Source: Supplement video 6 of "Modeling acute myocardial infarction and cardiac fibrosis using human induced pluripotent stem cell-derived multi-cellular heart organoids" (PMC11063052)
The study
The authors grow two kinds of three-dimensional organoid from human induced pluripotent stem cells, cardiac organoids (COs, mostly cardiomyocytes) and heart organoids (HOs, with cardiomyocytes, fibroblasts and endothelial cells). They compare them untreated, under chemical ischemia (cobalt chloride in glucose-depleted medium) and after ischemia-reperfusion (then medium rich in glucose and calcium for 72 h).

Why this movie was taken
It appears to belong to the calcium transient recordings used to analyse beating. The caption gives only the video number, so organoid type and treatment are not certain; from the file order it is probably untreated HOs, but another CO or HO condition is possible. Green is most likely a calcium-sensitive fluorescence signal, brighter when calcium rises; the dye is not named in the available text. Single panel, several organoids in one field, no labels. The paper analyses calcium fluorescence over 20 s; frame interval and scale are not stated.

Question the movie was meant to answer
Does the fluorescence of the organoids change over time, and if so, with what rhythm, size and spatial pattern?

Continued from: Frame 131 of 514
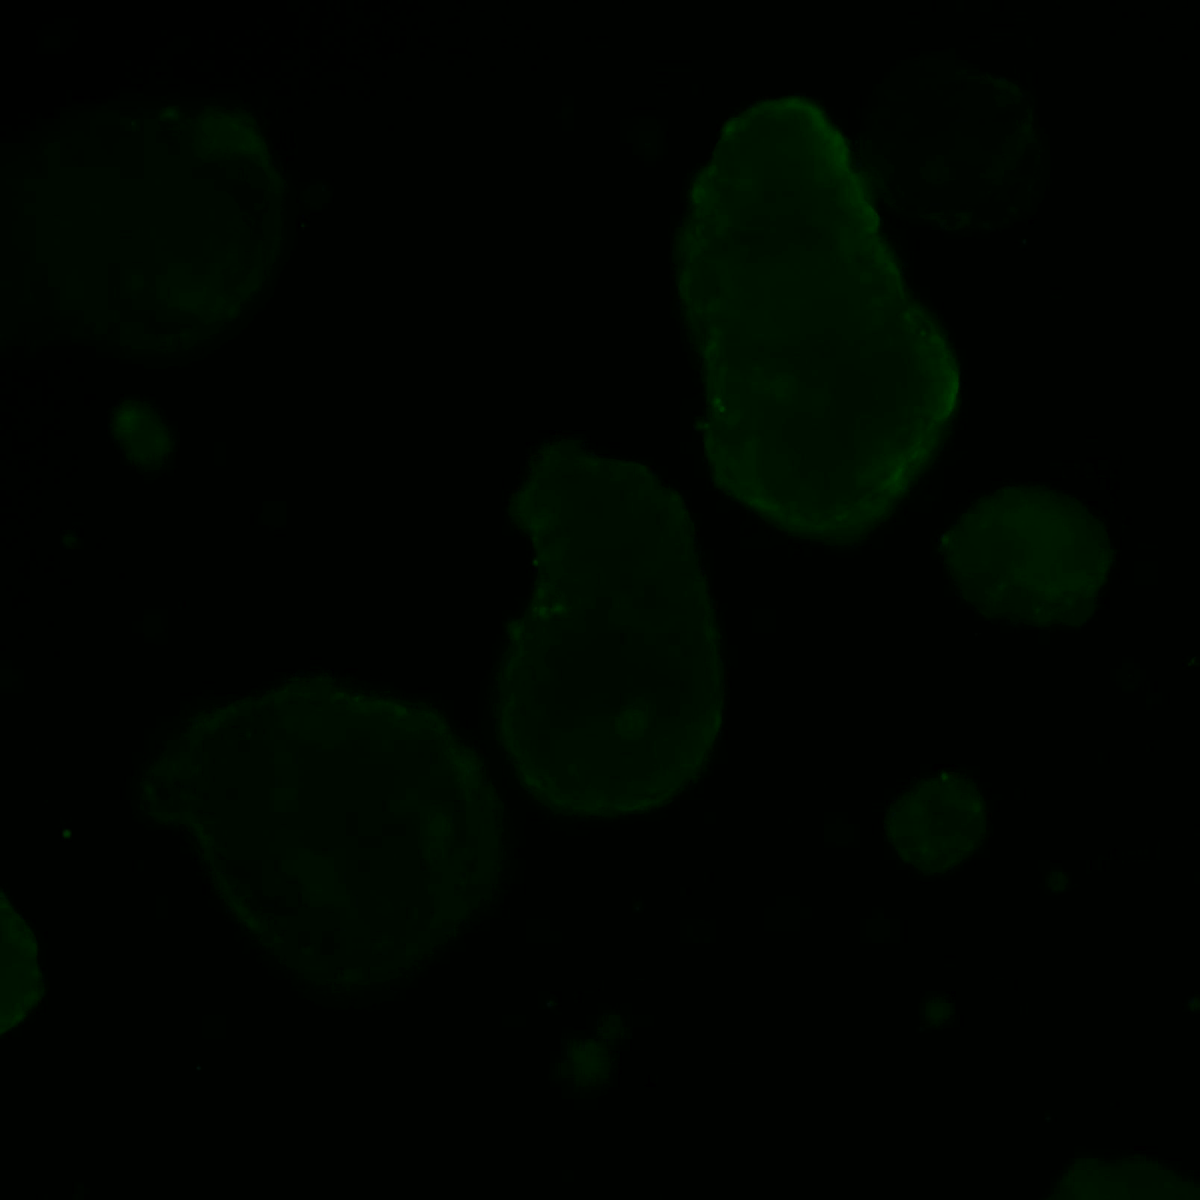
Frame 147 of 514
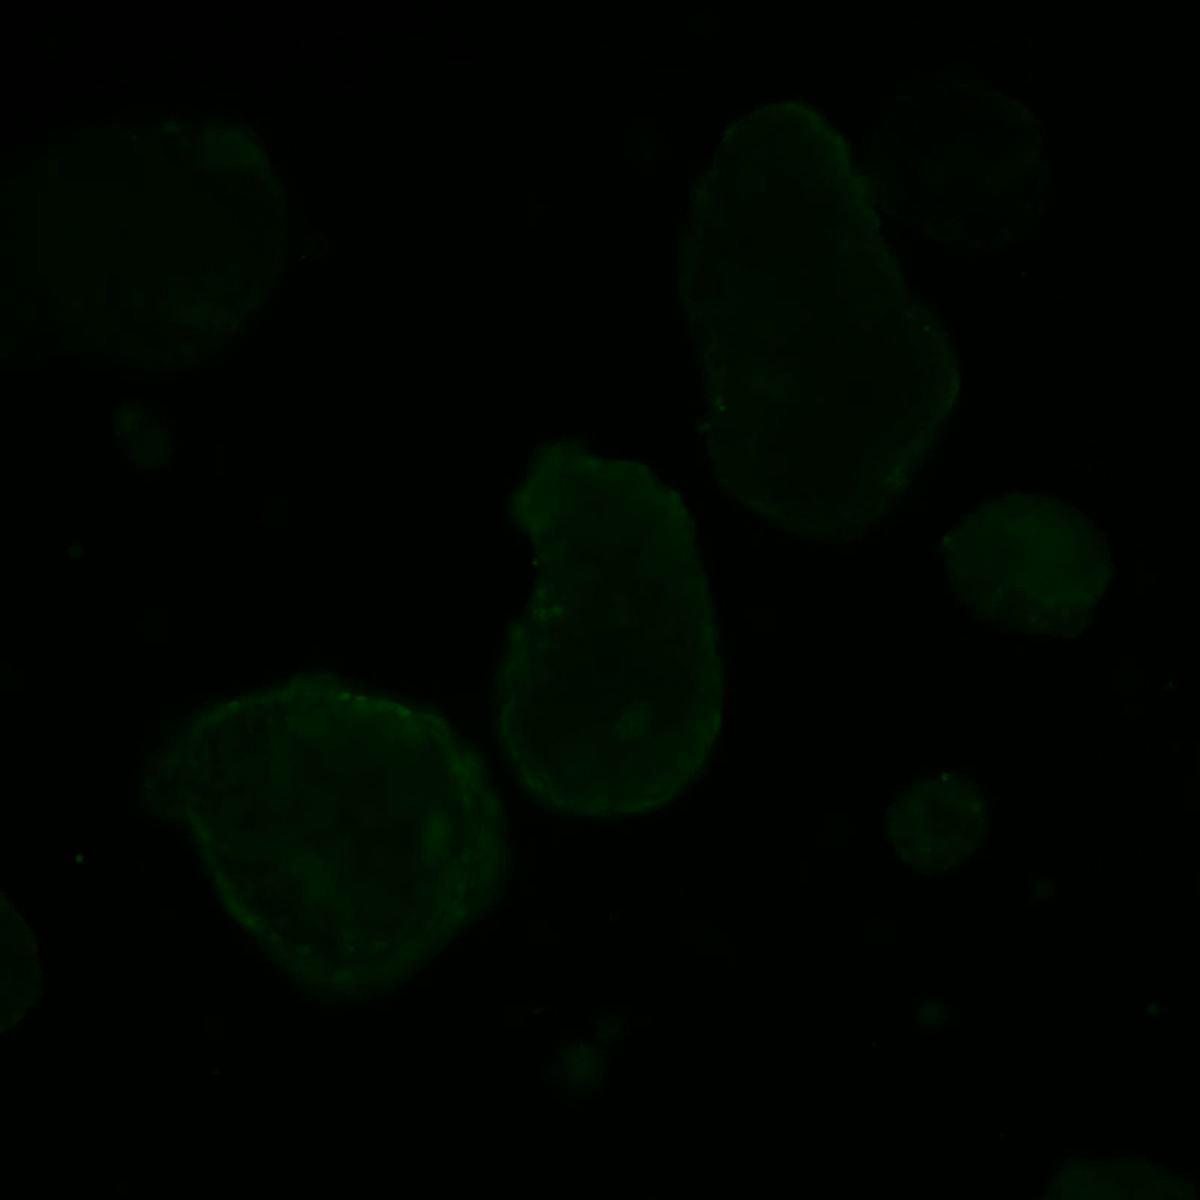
The lower-left and middle organoids now fire almost together, but this looks like two independent rhythms drifting into phase rather than coupling. Both rest at frame 135 and are bright by 138–139. Last round the middle organoid trailed by roughly 6–14 frames, so it has caught up, as expected if its pacemaker runs slightly faster. The next beats should separate them again if this is chance alignment.

The lower-left organoid's latest interval is about 38–43 frames, in line with its earlier ones given how seldom the picture renews around its previous beat. Its calcium is high at 139–142 and well into clearance by 147. The side lobe again brightens only weakly, strengthening the case that it is poorly coupled or partly non-myocyte tissue.

The upper organoid, left-edge organoid and tiny left piece return toward diastole. The small right piece fires by 136; its recent beats lie roughly 24–27 frames apart, making it faster than its large neighbours. The upper-left and larger round organoids still show no clear transient.

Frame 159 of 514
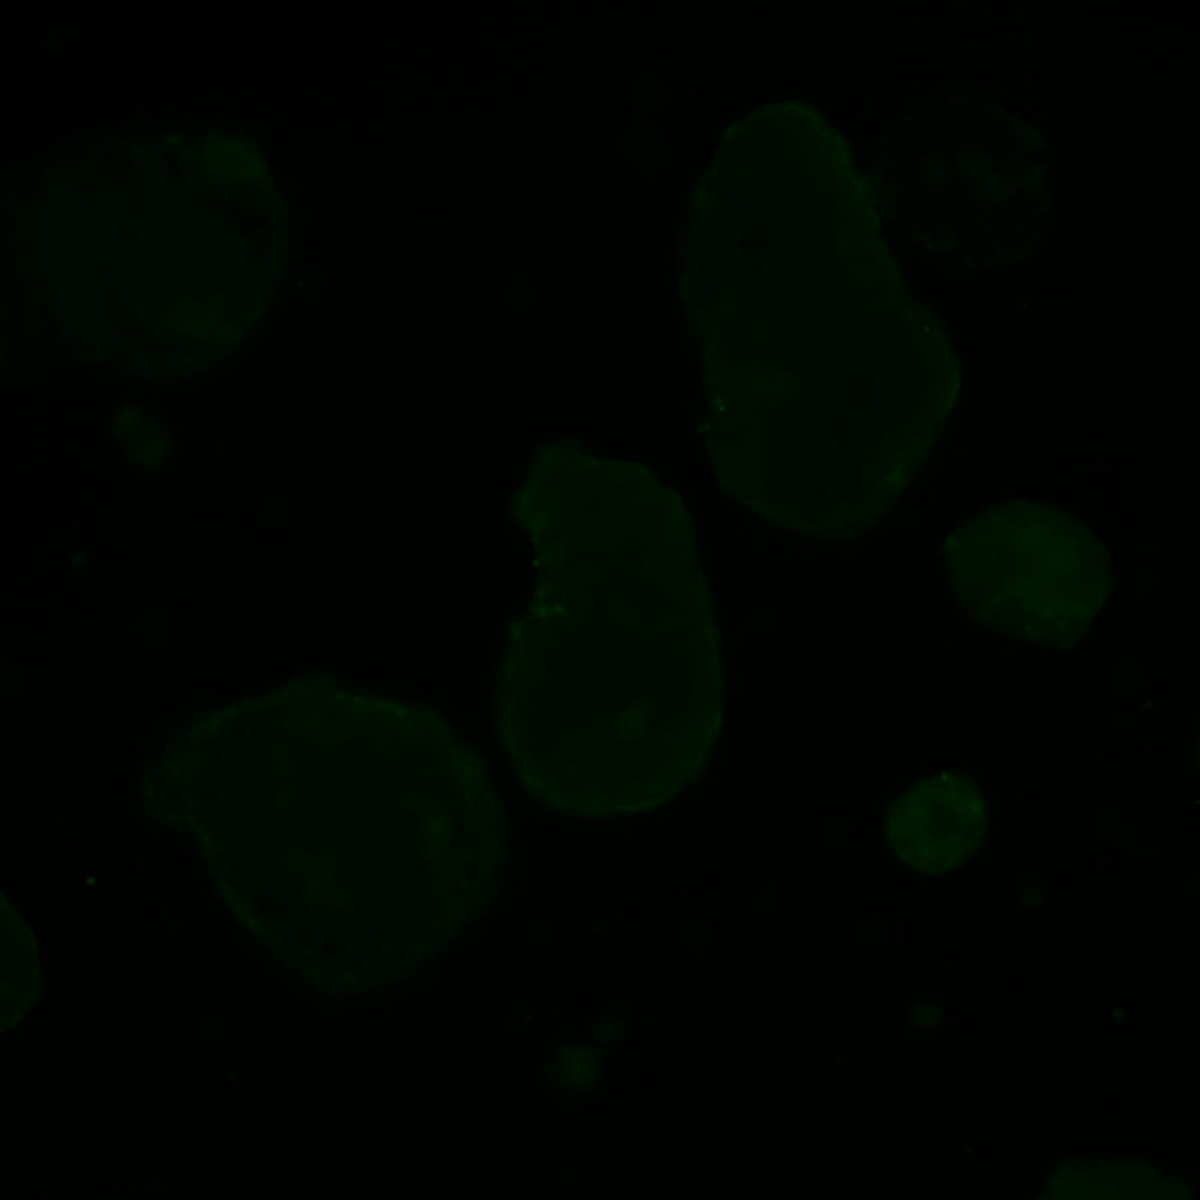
The lower-left and middle organoids finish clearing the calcium from their nearly simultaneous beats. Both have largely fallen by frame 151 and are near diastole by 155, some 12–19 frames after their upstrokes, so removal takes about as long as in earlier rounds. The side lobe also loses its much smaller rise, and rather more slowly, so it does take part weakly in the beat or picks up some of its neighbour's light.

The small round right piece then fires alone, at rest at frame 157 and bright throughout at 159. The interval from its last upstroke is about 21–28 frames, supporting a faster and fairly regular pacemaker. Its large neighbours stay diastolic, again as expected without electrical coupling. The upper organoid, roughly due from its estimated cycle, has not yet fired.

The upper-left and larger small round organoids still show no transient. They drift steadily as whole bodies while the beating organoids stay in place, which suggests loosely attached tissue carried by the medium rather than contraction.

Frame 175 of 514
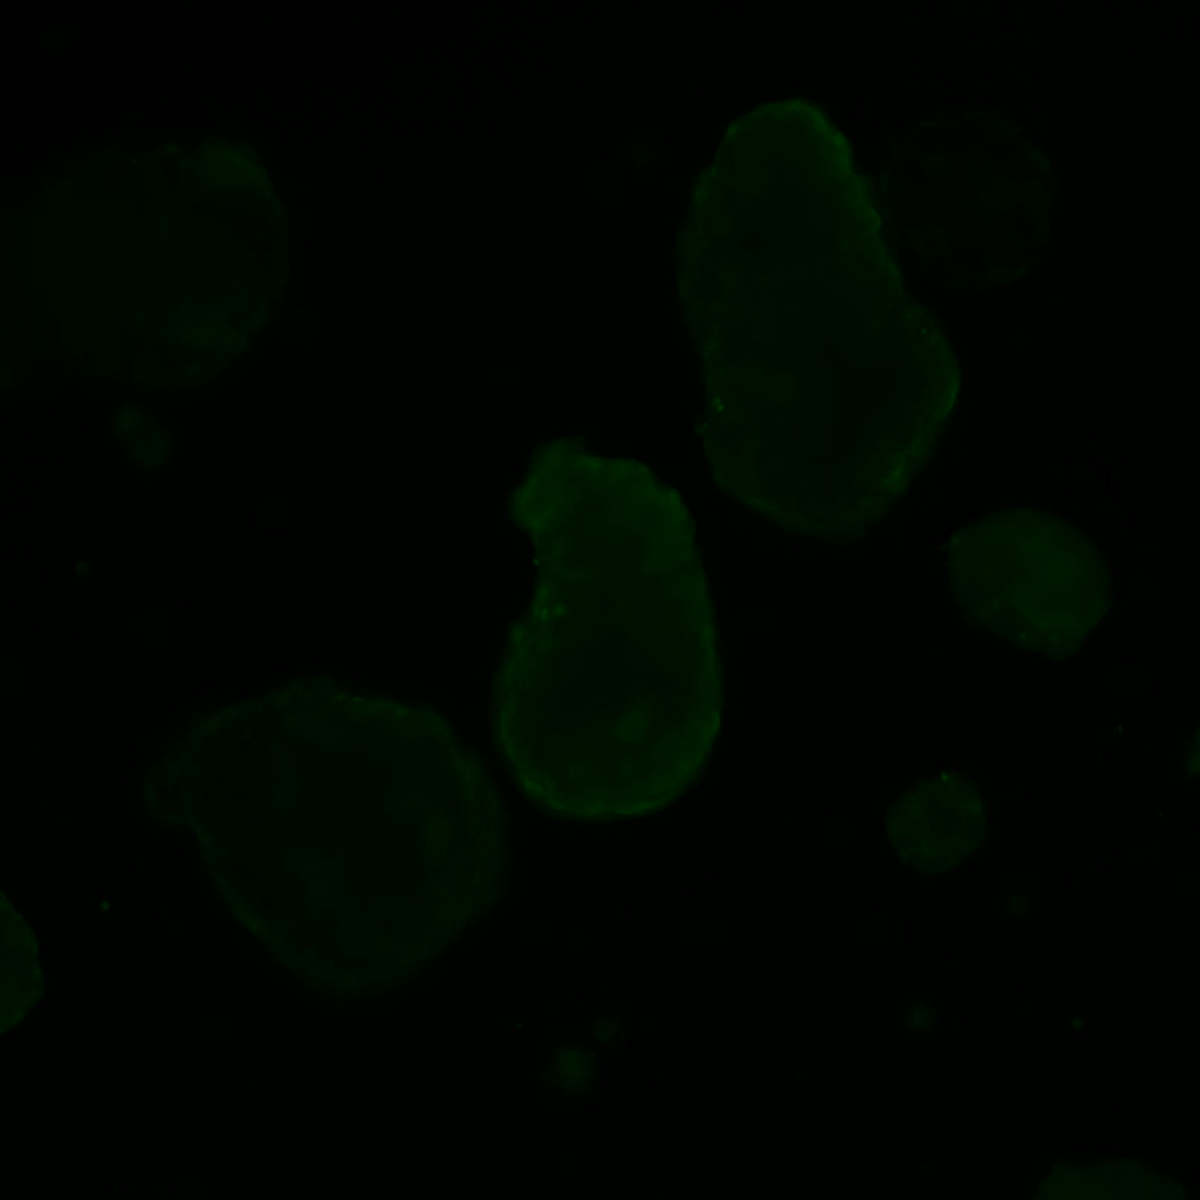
The middle organoid fires again while the lower-left one stays in diastole, so their nearly simultaneous beats were chance alignment of separate rhythms, as predicted. The middle organoid rests at frame 167, rises by 170 and is bright by 172, about 28–34 frames after its last upstroke. The lower-left organoid is still dim at frame 175, at least 36 frames after its own, and should be due soon.

The upper organoid fires first, beginning to brighten by frame 164, bright throughout at 167 and largely cleared by 175. Its interval of about 37–45 frames fits its earlier estimate. The left-edge organoid rises between 164 and 167, again close to the upper one. The two lie far apart, so similar pacemaker periods are likelier than coupling.

The small round right piece is back near diastole by frame 167. Its calcium clears within about eight frames, faster than in the lower-left organoid, perhaps reflecting a shorter action potential at its higher rate. The upper-left and larger round organoids remain silent.

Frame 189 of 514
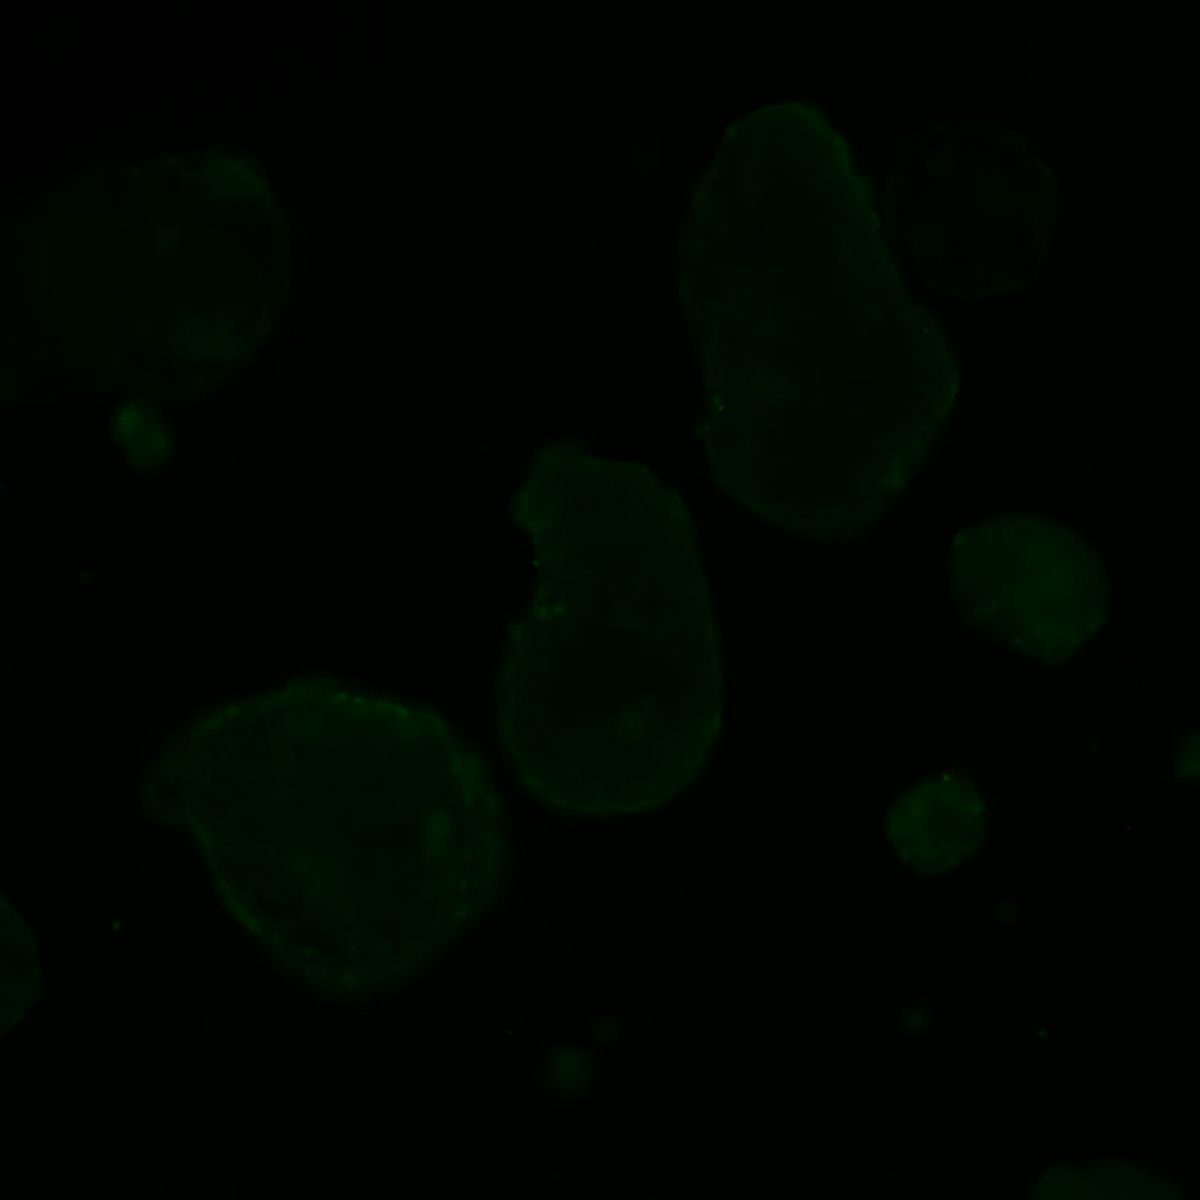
The lower-left organoid fires on schedule, now trailing the middle one by about 5–13 frames after their coincident previous beat. That continued drift is what a slightly faster middle pacemaker predicts. The lower-left tissue is still in diastole at frame 175, bright by 180–182 and well into calcium clearance by 189. Its interval of about 40 frames fits its earlier average. Its side lobe again responds little.

The middle organoid returns close to diastole by about frame 182, and the upper one remains there, as expected for its slower cycle.

The tiny left piece fires between frames 181 and 184, some 60 frames after its last beat at 122. Its earlier intervals were about 43 and 50, so its pacemaker is slowing, perhaps because few cells stabilise its rhythm. The drifting upper-left organoid has almost reached it but stays dark. The small round right piece fires between 183 and 187, after about 27 frames, and stays fairly regular. The upper-left and larger round organoids remain silent.

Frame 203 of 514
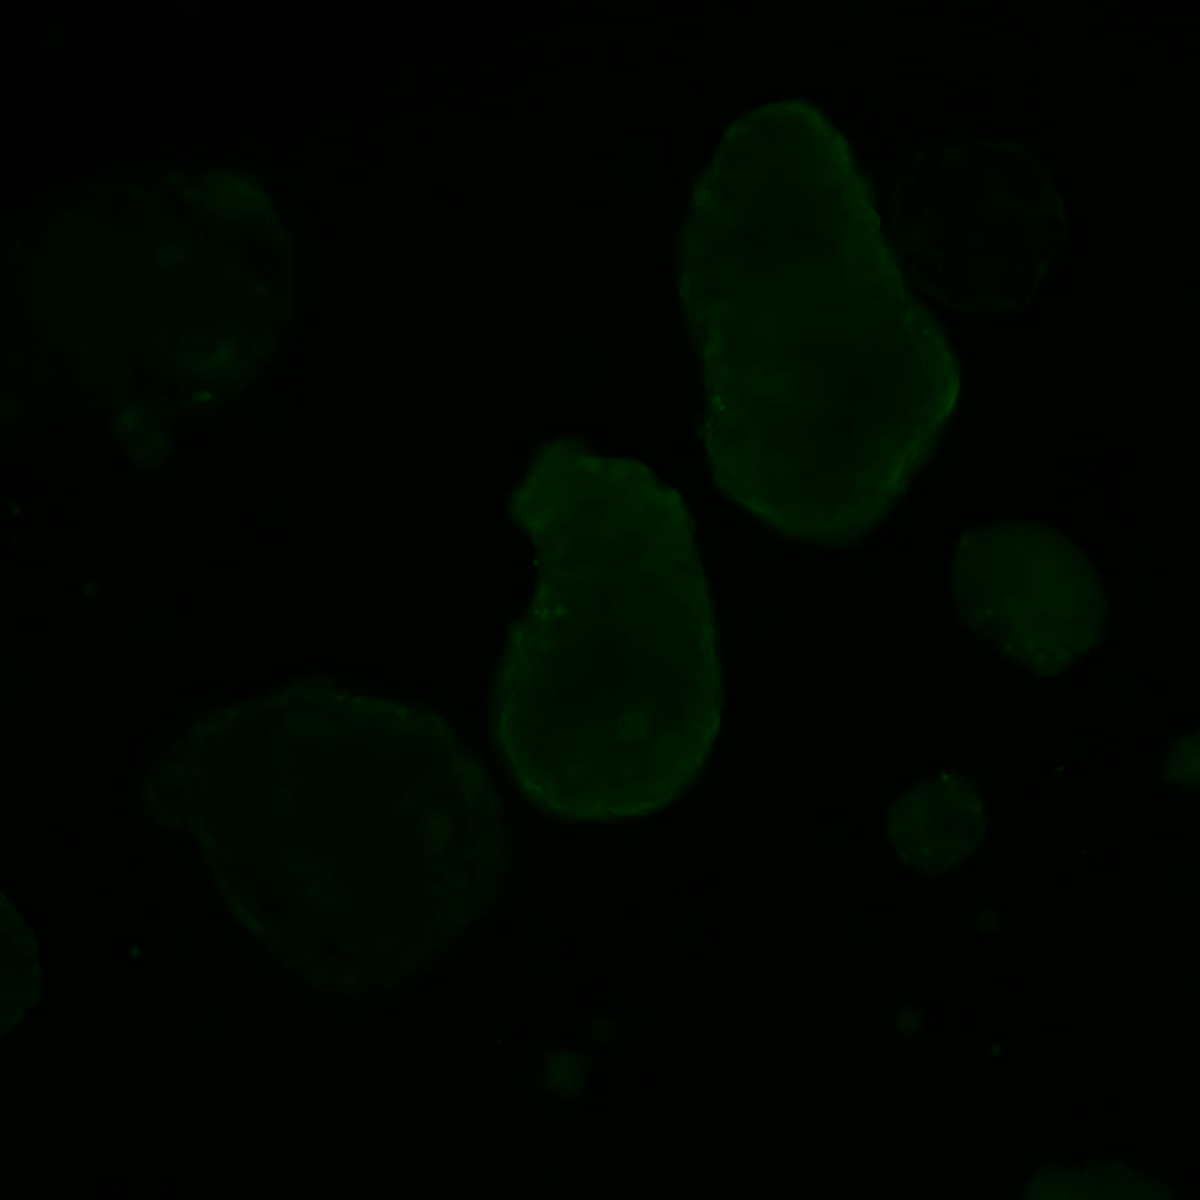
The middle and upper organoids now fire in the same few frames, moving from diastole at frame 201 to bright throughout at 203. The picture jumps ahead here, judging from how far the drifting tissue moves at once, so neither the speed of the rise nor which tissue led can be read. Their intervals, about 31–36 and 37–41 frames, match their earlier cycles. The upper organoid led the middle by some 11–20 frames two rounds ago and 3–8 last round, so the faster middle pacemaker has probably just caught up, as it did with the lower-left organoid. If so, it should lead next time; staying locked would instead suggest a mechanical or other link across the gap.

The lower-left organoid returns close to diastole by about frame 196–201. The tiny left and small round right pieces clear sooner, mostly by 194.

A faint round organoid almost touching the upper one stays dark through its beat, so proximity has not brought detectable coupling. It drifts past as a whole body, like the still-silent upper-left and larger round organoids, which fits loose attachment.

